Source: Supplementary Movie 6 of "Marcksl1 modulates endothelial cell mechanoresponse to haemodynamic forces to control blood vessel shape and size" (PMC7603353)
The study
The authors change the level of Marcksl1, an actin-binding protein, in endothelial cells (the cells lining blood vessels) of living zebrafish embryos and in cultured human endothelial cells, and examine cell shape, membrane, actin and vessels.

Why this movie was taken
To follow actin and the cell membrane together in endothelium given extra Marcksl1b. The embryo is 2 days old, Tg(fli1:Lifeact-mCherry), with mosaic expression of Marcksl1b-EGFP, so only some endothelial cells carry the extra protein. Green is Lifeact (actin filaments); magenta is Marcksl1b-EGFP, which sits at the plasma membrane and also serves as a membrane marker; overlap looks white. There is one panel. Boxes A and B are two regions picked by the authors. The vessel type is not stated for this movie. The clock is minutes:seconds, 00:00 to 19:54, over 200 frames (about 6 s apart if evenly spaced). Scale bar 5 µm. Untreated control actin is in a separate movie.

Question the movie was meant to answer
How do the cell outline and the actin along it change over time, and how do boxes A and B compare?

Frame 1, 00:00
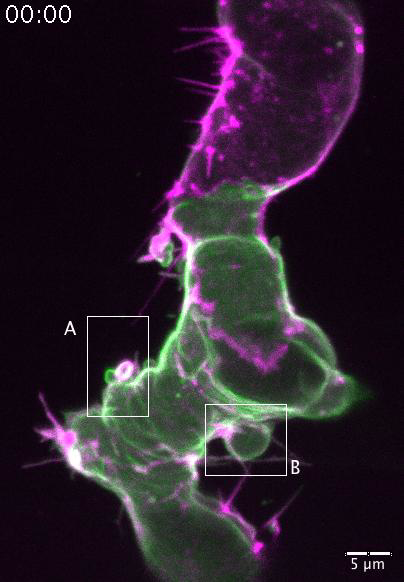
Endothelial cells form the wall of this vessel, and each holds its shape through an actin cortex tethered beneath the plasma membrane. That cortex resists outward pressure from the cytoplasm and the lumen. Where it weakens or detaches, membrane can balloon into a bleb, which usually retracts once actin and myosin reassemble beneath it; filopodia instead extend on bundled actin. Marcksl1b binds both membrane and actin, so the experiment asks how an excess of it alters this coupling.

The wall is already irregular at the start. Broad swellings alternate with a narrower neck, and slender filopodia several micrometres long, rich in Marcksl1b, project from its outer surface. The upper segment carries strong Marcksl1b but little Lifeact along its edge, whereas the middle has a thick, continuous actin rim with patchy Marcksl1b. This may reflect mosaic expression in different cells; the curved actin bands crossing the middle are probably cell junctions or folds.

In A, small ring-like protrusions sit on the wall, one with Marcksl1b and Lifeact together. In B, a rounded protrusion about 4–5 µm wide already has a thin Lifeact rim, with Marcksl1b concentrated near its base. Both look like blebs, but a single frame cannot show whether they are expanding, stable or retracting.

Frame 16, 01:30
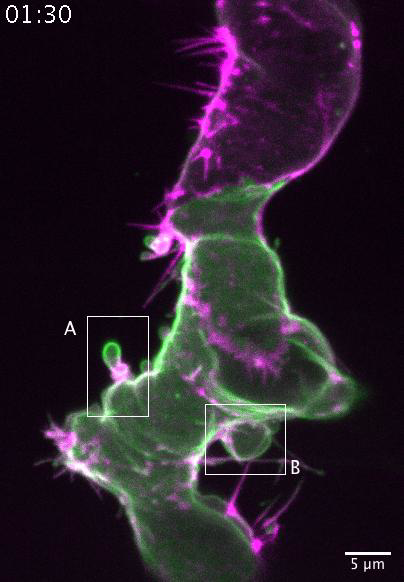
The endothelial wall is blebbing locally while its overall outline holds, so pressure is probably being released where membrane-cortex coupling is weak. In A, the small protrusions rebuild within tens of seconds. The Marcksl1b-rich ring shrinks and dims by 00:30, then a Marcksl1b-rich base reappears under a Lifeact-rimmed one. By 01:30 a bulb about 2 µm wide stands on this compact base, like a new bleb budding from an older, collapsing one. Its Lifeact rim shows that it already has a thin actin shell. Its low Marcksl1b may reflect freshly stretched membrane, and the bright base may be membrane crumpled by retraction, though movement through focus could contribute. A cluster beside the neck also repeatedly reshapes its rings.

The larger bleb in B keeps its size, so it is neither expanding nor clearly retracting. Its contour becomes slightly angular and Marcksl1b spreads along one side, perhaps as cortex begins to pull unevenly on the membrane. Filopodia persist, with some changing length.

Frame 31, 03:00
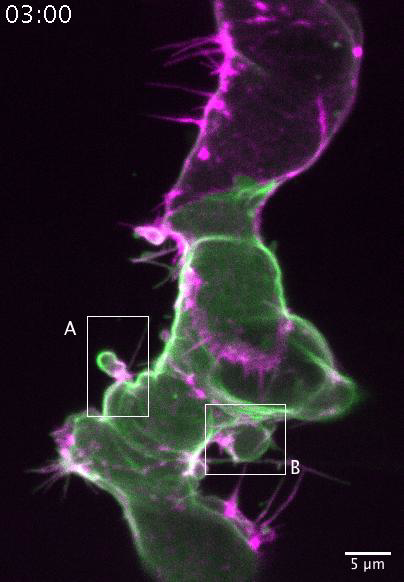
The endothelial cell keeps renewing A's bleb by budding from its own tip while the main wall holds, so the instability remains local. By 01:42 the bulb of 01:30 has become a ring carrying both Marcksl1b and Lifeact, and a small Lifeact-rich, Marcksl1b-poor bud swells from its top. The bud elongates while the old ring closes into the Marcksl1b-rich stalk by about 02:12. The tip then bends outward, its near side gains Marcksl1b, and a further Lifeact-rich bud on the far side becomes the round bulb of 03:00. The cell therefore keeps replacing the tip: newly raised membrane is poor in Marcksl1b, and the part behind gains it as it narrows. Cytoplasm is probably squeezed forward as the older part contracts.

By the neck, the cluster loses its separate Lifeact-rich tip by about 02:30, leaving one Marcksl1b-rich loop.

B changes more slowly. Its bleb narrows slightly and stays angular as Marcksl1b compacts at its base, but its outer edge does not move inward, so retraction is not evident. On the wall just outside B, a small Lifeact-rich bleb rises from about 02:00 and carries Marcksl1b by 02:54. Nearby filopodia extend and withdraw independently.

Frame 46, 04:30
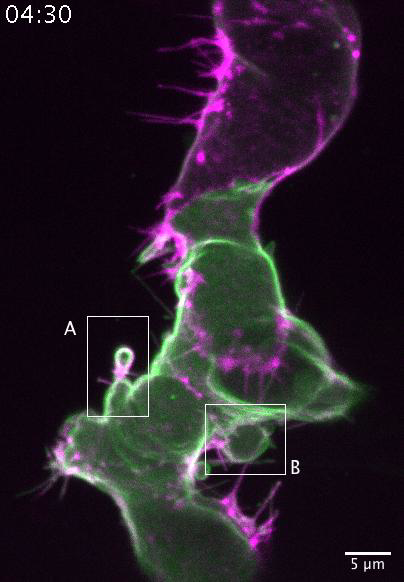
The endothelial cell is cycling blebs quickly at A, each new one growing from its predecessor, and the last one strengthens its actin shell before it shrinks. By 03:12 the old bulb is a Marcksl1b- and Lifeact-bearing ring with a small Lifeact-rich bud; by 03:30 a taller Lifeact-rimmed bulb stands there. Another bud appears on the opposite side by 03:48 and enlarges until about 04:12. Over the next 18 s its Lifeact rim brightens by at least a third and Marcksl1b rises about threefold, while its width barely changes. In cultured cells, too, cortex reassembles beneath the bleb membrane before retraction [PMC7817837]. Because the gain comes before shrinkage, Marcksl1b probably enters through the narrow base or is recruited by the maturing cortex. Early Lifeact may include soluble reporter as well as new cortex.

The neck cluster also renews itself, ending with an elongated Lifeact-rich protrusion. The bleb in B keeps its size, and its Lifeact rim is only about 60% as bright as those of A's growing bulbs, so its cortex may be too sparse to pull the membrane back. Just outside it, the earlier small bleb gives way to a larger Lifeact-rich one by 03:30. Renewal therefore varies between neighbouring sites.

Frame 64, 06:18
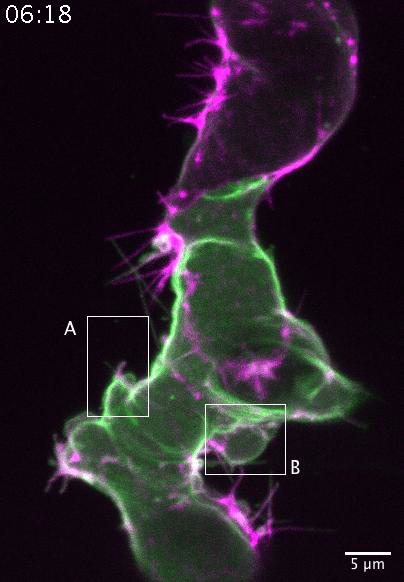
The endothelial cell is now retracting blebs at several sites, and at A the chain of renewal breaks. From 04:30 to 05:06 the terminal bulb shrinks, loses its open centre and becomes a compact Marcksl1b-rich knob. It is a short stub by 05:42 and a thin spike by 06:00. This closure follows the strengthening of its Lifeact rim, as expected if rebuilt cortex pulls the membrane in. Marcksl1b stays intense as the bulb closes, so concentration in shrinking, probably crumpled membrane now adds to the earlier gain. Lifeact fades from the remnant before most Marcksl1b does, as though the contracted actin shell disassembles or is drawn back first. A small, faint Lifeact-rimmed ring beside the spike at 06:18 may be a new bleb starting from the base rather than the old tip.

The neck protrusion condenses into a compact body carrying both markers by about 05:24, while filopodia around it lengthen. The small bleb just outside B disappears, but B's main bleb persists, slightly flattened. Its Lifeact rim has faded a little while the main wall has not, so it shows none of the strengthening that preceded retraction in A. Within the vessel outline, Marcksl1b patches gather into a star-shaped cluster, perhaps folded membrane seen face-on.

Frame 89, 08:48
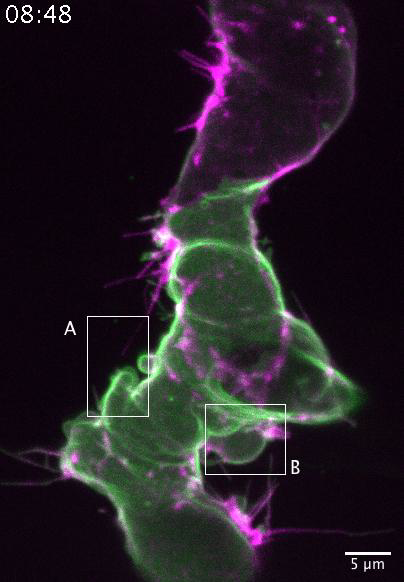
The endothelial cell has moved its blebbing in A to a fresh wall site. Remnants on the old lobe merge into a rounded, Lifeact-lined edge, while a bleb about 2 µm wide appears on the previously smooth wall nearby between 07:36 and 08:00. It begins Lifeact-bright and Marcksl1b-poor, then gains Marcksl1b by 08:24, mainly on its wall-facing side, as its width falls by less than a fifth. The gain exceeds what that slight shrinkage would give, so entry or recruitment probably contributes here too. Just below the neck, the wall also bows out as a broad, shallow, Lifeact-edged bulge.

B's main bleb keeps roughly its size, but Marcksl1b fades from one flank and gathers at the other, so a stable shape still permits membrane-protein redistribution.

The star-shaped Marcksl1b cluster spreads into a U-shaped band by 07:36, perhaps a shifting cell border or ridge rather than a simple fold. Beyond A, long filopodia carrying both markers extend from the lower bulge.

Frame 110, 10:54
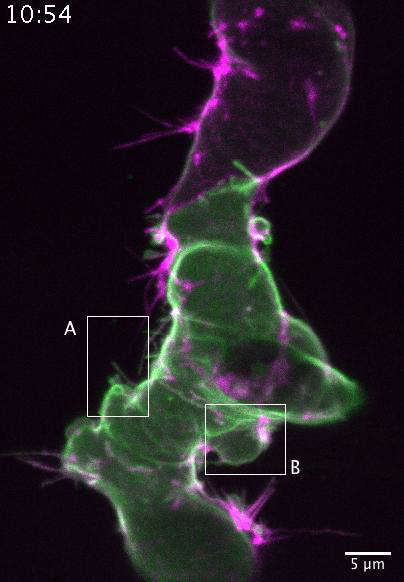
The endothelial cell retracts its fresh bleb in A and starts another across the neck, so instability keeps changing sites. A's bleb holds a strong Lifeact rim until about 09:30, shrinks through 10:36 and is gone by 10:54, leaving thin protrusions along that wall. This fits an actin shell pulling the membrane back, though myosin is not visible. Its Marcksl1b had already weakened by 09:00, so the gain I described was not lasting.

Across the neck, a Lifeact-rimmed bleb appears by about 10:06 and reaches its full width of just over 2 µm by 10:24. It gains Marcksl1b mainly from 10:36 to 10:54, with little change in width until it begins to narrow at the end, then bears a small Lifeact-rich bud by 10:54, like A's earlier chain. Gain after growth stops but largely before shrinkage favours entry or recruitment over concentration alone.

B's bleb persists, slightly narrower, with Marcksl1b compacted on one flank. Its Lifeact rim keeps fading while the main wall keeps its own.

On the upper segment, a Marcksl1b-rich filopodium lengthens to roughly 9 µm. Two Lifeact-rich, Marcksl1b-poor spikes appear within the vessel outline, perhaps filopodia of a cell expressing less Marcksl1b.

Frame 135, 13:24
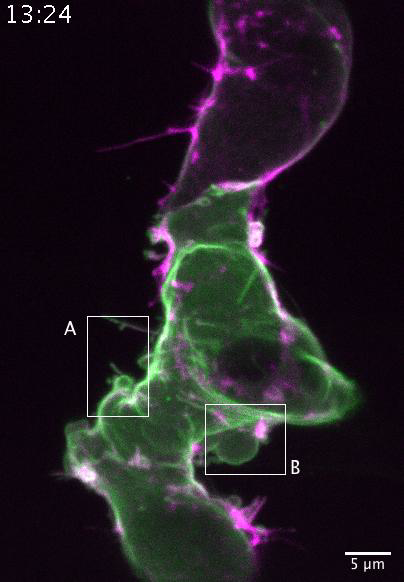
The endothelial cell runs a rapid chain of bleb renewal across the neck. The Lifeact-rich bud there enlarges as its parent closes and is the dominant ring by 12:12. A second Lifeact-rich ring appears below it by 12:30 and more than doubles its Marcksl1b by 13:00 while narrowing only slightly; both then compact into one body rich in both markers by 13:24. Marcksl1b therefore arrives before most of the compaction, supporting entry or recruitment, with shrinkage probably concentrating it further.

A's old lobe was not finished, as its merged remnants had suggested. A Lifeact-lined knob there opens into a small ring by 11:42, gains Marcksl1b by 12:12 and is then replaced by a second Lifeact-rich ring, open by 12:42 and still present at 13:24. A site can thus reactivate after quiescence and renew itself. B's bleb instead survives and becomes rounder, with Marcksl1b still compacted on one flank. Its Lifeact rim is now more than a quarter fainter than at the start and has not strengthened, so a weak cortex may be failing to retract it.

Long filopodia on the lower bulge withdraw by about 12:12, leaving a patch rich in both markers, while the upper segment's long filopodium reaches roughly 11 µm. One Lifeact-rich inner spike disappears and the other lengthens, showing independent control of each protrusion.

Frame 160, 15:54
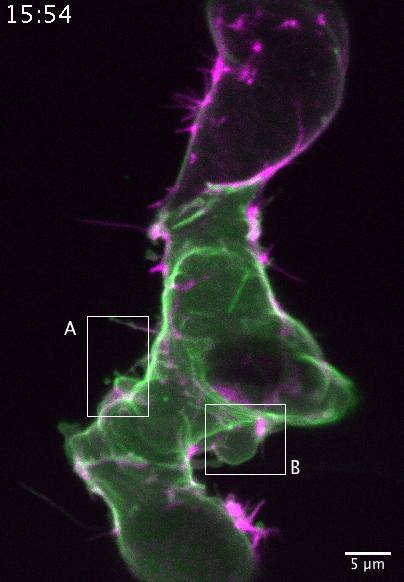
The endothelial cell repeats the same bleb sequence at two separate sites: a Lifeact-rich, Marcksl1b-poor ring gains Marcksl1b, then compacts. Across the neck, the compacted body buds a new Lifeact ring by 13:42, which gains little Marcksl1b at its free edge and collapses by about 14:54. A fresh Lifeact-rich bud replaces it by 15:00, carries both markers by 15:30 and is flattened into the wall by 15:54. In A, the ring left at 13:24 sinks into a mound by about 14:24, and a new Lifeact-rich ring opens at 14:36. It gains strong Marcksl1b by 15:06, condenses by 15:30 and gives way to another Lifeact-lined ring by 15:54. Two blebs thus become enriched about half a minute after opening, whereas one lasts over a minute with little gain. Enrichment therefore seems to depend on each bleb's state, perhaps its neck or cortex, rather than on a fixed diffusion time. B's bleb stays rounded without compacting.

At the border with the upper segment, a Lifeact-rich wedge becomes a finger about 5 µm long that swings within tens of seconds, probably a protrusion from a cell with less Marcksl1b. The upper segment's long filopodium has shortened to about half its length by 14:36, while another extends to about 8 µm from the neck.

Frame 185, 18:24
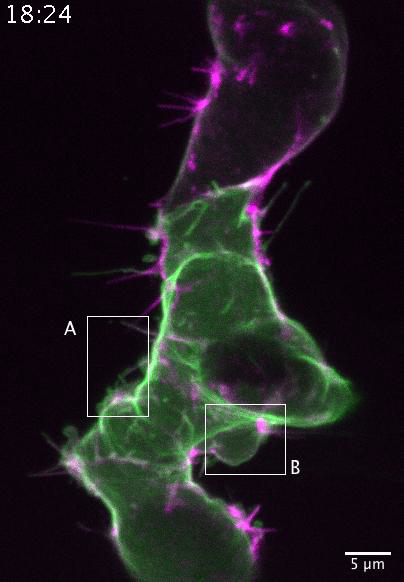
The endothelial cell is quieting its blebs at the neck and in A and extending filopodia, most clearly at the neck. Where the bleb chain had run, the wall stays flattened under a Marcksl1b-rich edge with no new large ring. From about 16:36, thin Lifeact-bearing, Marcksl1b-poor filopodia rise beside it, reaching roughly 8 µm by 18:24, and another extends from the opposite wall by 18:00 among Marcksl1b-rich ones. Membrane and actin freed by bleb retraction may feed them, but this is a guess; neighbouring cells could also own the Marcksl1b-poor ones.

In A, the Lifeact-lined ring rounds up to about 2 µm by 16:06. It then widens and sinks, by 16:42, into a low dome with a faint rim, while Marcksl1b gathers in a spot at its base. The dome edge regains Lifeact by 17:42, so this bleb merges into the lobe instead of closing into a knob. On the neighbouring lobe beyond A, by contrast, a stalked bleb about 2 µm wide persists, so quieting is not uniform. B's bleb also persists, becoming slightly angular again, its Lifeact rim still faint.

At the upper border, a Lifeact-rich spike grows to nearly 4 µm by 17:12 and is mostly withdrawn by 18:24, while the inner spike shortens.

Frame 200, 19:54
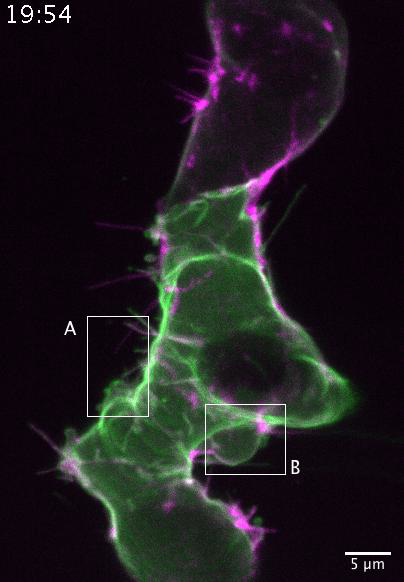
The endothelial cell stays largely quiet in blebbing, and its new filopodia begin to withdraw. The long Lifeact-bearing filopodium at the neck buckles by 18:36, curls at its tip and is nearly gone by 19:54, probably as tip assembly stops while retrograde flow continues. Across the neck, one of two filopodia shortens to about 3 µm by 18:54 and is a stub by 19:54, while the other stays near 8 µm. No large bleb follows at these sites, which gives no support to my guess that blebs and filopodia trade membrane. Within the outline, a thin Marcksl1b-rich process reaches about 4–5 µm.

In A, the lobe keeps its actin-lined edge, loses some Marcksl1b and bears only small knobs and thin protrusions. The stalked bleb on the lobe beyond A shrinks but remains. B's bleb rounds again at similar size, with Marcksl1b mainly on one flank.

Over the movie, A repeatedly grows and retracts short-lived blebs with strong Lifeact rims. B holds one bleb for about 20 minutes while its Lifeact rim fades by about a third and the main wall's does not, so it probably persists because it never builds enough cortex to retract. In the study's control movie, a wild-type vessel wall stays smooth for 10 minutes, which favours excess Marcksl1b as the cause, though one vessel of each is not a test.

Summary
Endothelial cells keep their outline by tethering plasma membrane to an actin cortex. In this vessel the main wall held for about 20 minutes while membrane bulged locally as blebs, probably where that coupling was weak. In A, small blebs budded from predecessors until about 04:12; the last strengthened its Lifeact rim by 04:30 and shrank to a spike by 06:00. Blebbing restarted on nearby wall before 08:00 and on the old lobe by 11:42. Across the neck, a similar chain ran from about 10:06 to 15:54. Many blebs began Lifeact-rimmed and Marcksl1b-poor, gained Marcksl1b, then compacted, which fits a contracting actin shell, although myosin is not visible here. The gain often preceded most of the shrinkage, so entry or recruitment probably contributes alongside concentration of shrinking membrane. B's bleb persisted throughout with a weak, fading Lifeact rim. Filopodia extended and withdrew independently over the whole movie. After about 16:42, large blebs became rare at A and the neck, though one persisted on the lobe beyond A, while Lifeact-bearing filopodia rose near the neck and partly withdrew by 19:54.

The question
The movie answers the descriptive question clearly for these two sites. The broad outline persists while its edge repeatedly blebs, and Lifeact rims blebs both while they grow and while they shrink. In A, blebs about 2 µm wide last from under a minute to about three minutes, and their Lifeact rims are bright, rising further just before the retraction that begins at 04:30; compare the ring on a stalk at 04:30, the fresh wall bleb at 08:48 and the actin-lined lobe at 19:54. In B, one bleb about 4–5 µm wide stays from 00:00 to 19:54, alternating between rounded and angular, while Marcksl1b shifts from its base mainly to one flank. B's Lifeact rim starts at roughly 60% of the brightness of A's growing bulbs and fades by a further third while the main wall stays constant. The contrast fits retraction where cortex rebuilds and persistence where it does not. The cause is only partly addressed: the study's control movies show smooth wild-type walls over about 10 minutes, which favours excess Marcksl1b, but one vessel of each is not a test.

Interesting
First, Lifeact outlines new blebs before Marcksl1b enriches, and in some blebs this takes about half a minute. Marcksl1b may enter through a narrow base or be recruited by maturing cortex. The order is fairly clear, the mechanism uncertain. Photobleaching Marcksl1b in single blebs, alongside an independent membrane marker and soluble fluorophore, would separate entry from crumpling and reveal any soluble Lifeact contribution.

Second, B's bleb neither retracts nor buds, although Marcksl1b redistributes around it. Its cortex is probably too sparse to pull the membrane back. Persistence and the weak rim are clear; this cause is an inference, and B might instead be a stable lobe or a pouch filled with plasma, as blebs are in a companion movie with dye in the lumen. In another companion movie, myosin concentrates at bleb bases in Marcksl1b-expressing cells, so imaging myosin in B, with three-dimensional imaging of its connection, would test whether the contractile cortex is missing.

Third, Lifeact-rich, Marcksl1b-poor spikes appear within the outline and at the upper border (by 10:54 and 15:54). They may belong to cells expressing less Marcksl1b; I am moderately unsure, because filopodia could exclude the protein. Junction labelling and single-cell membrane colours would identify their owners.

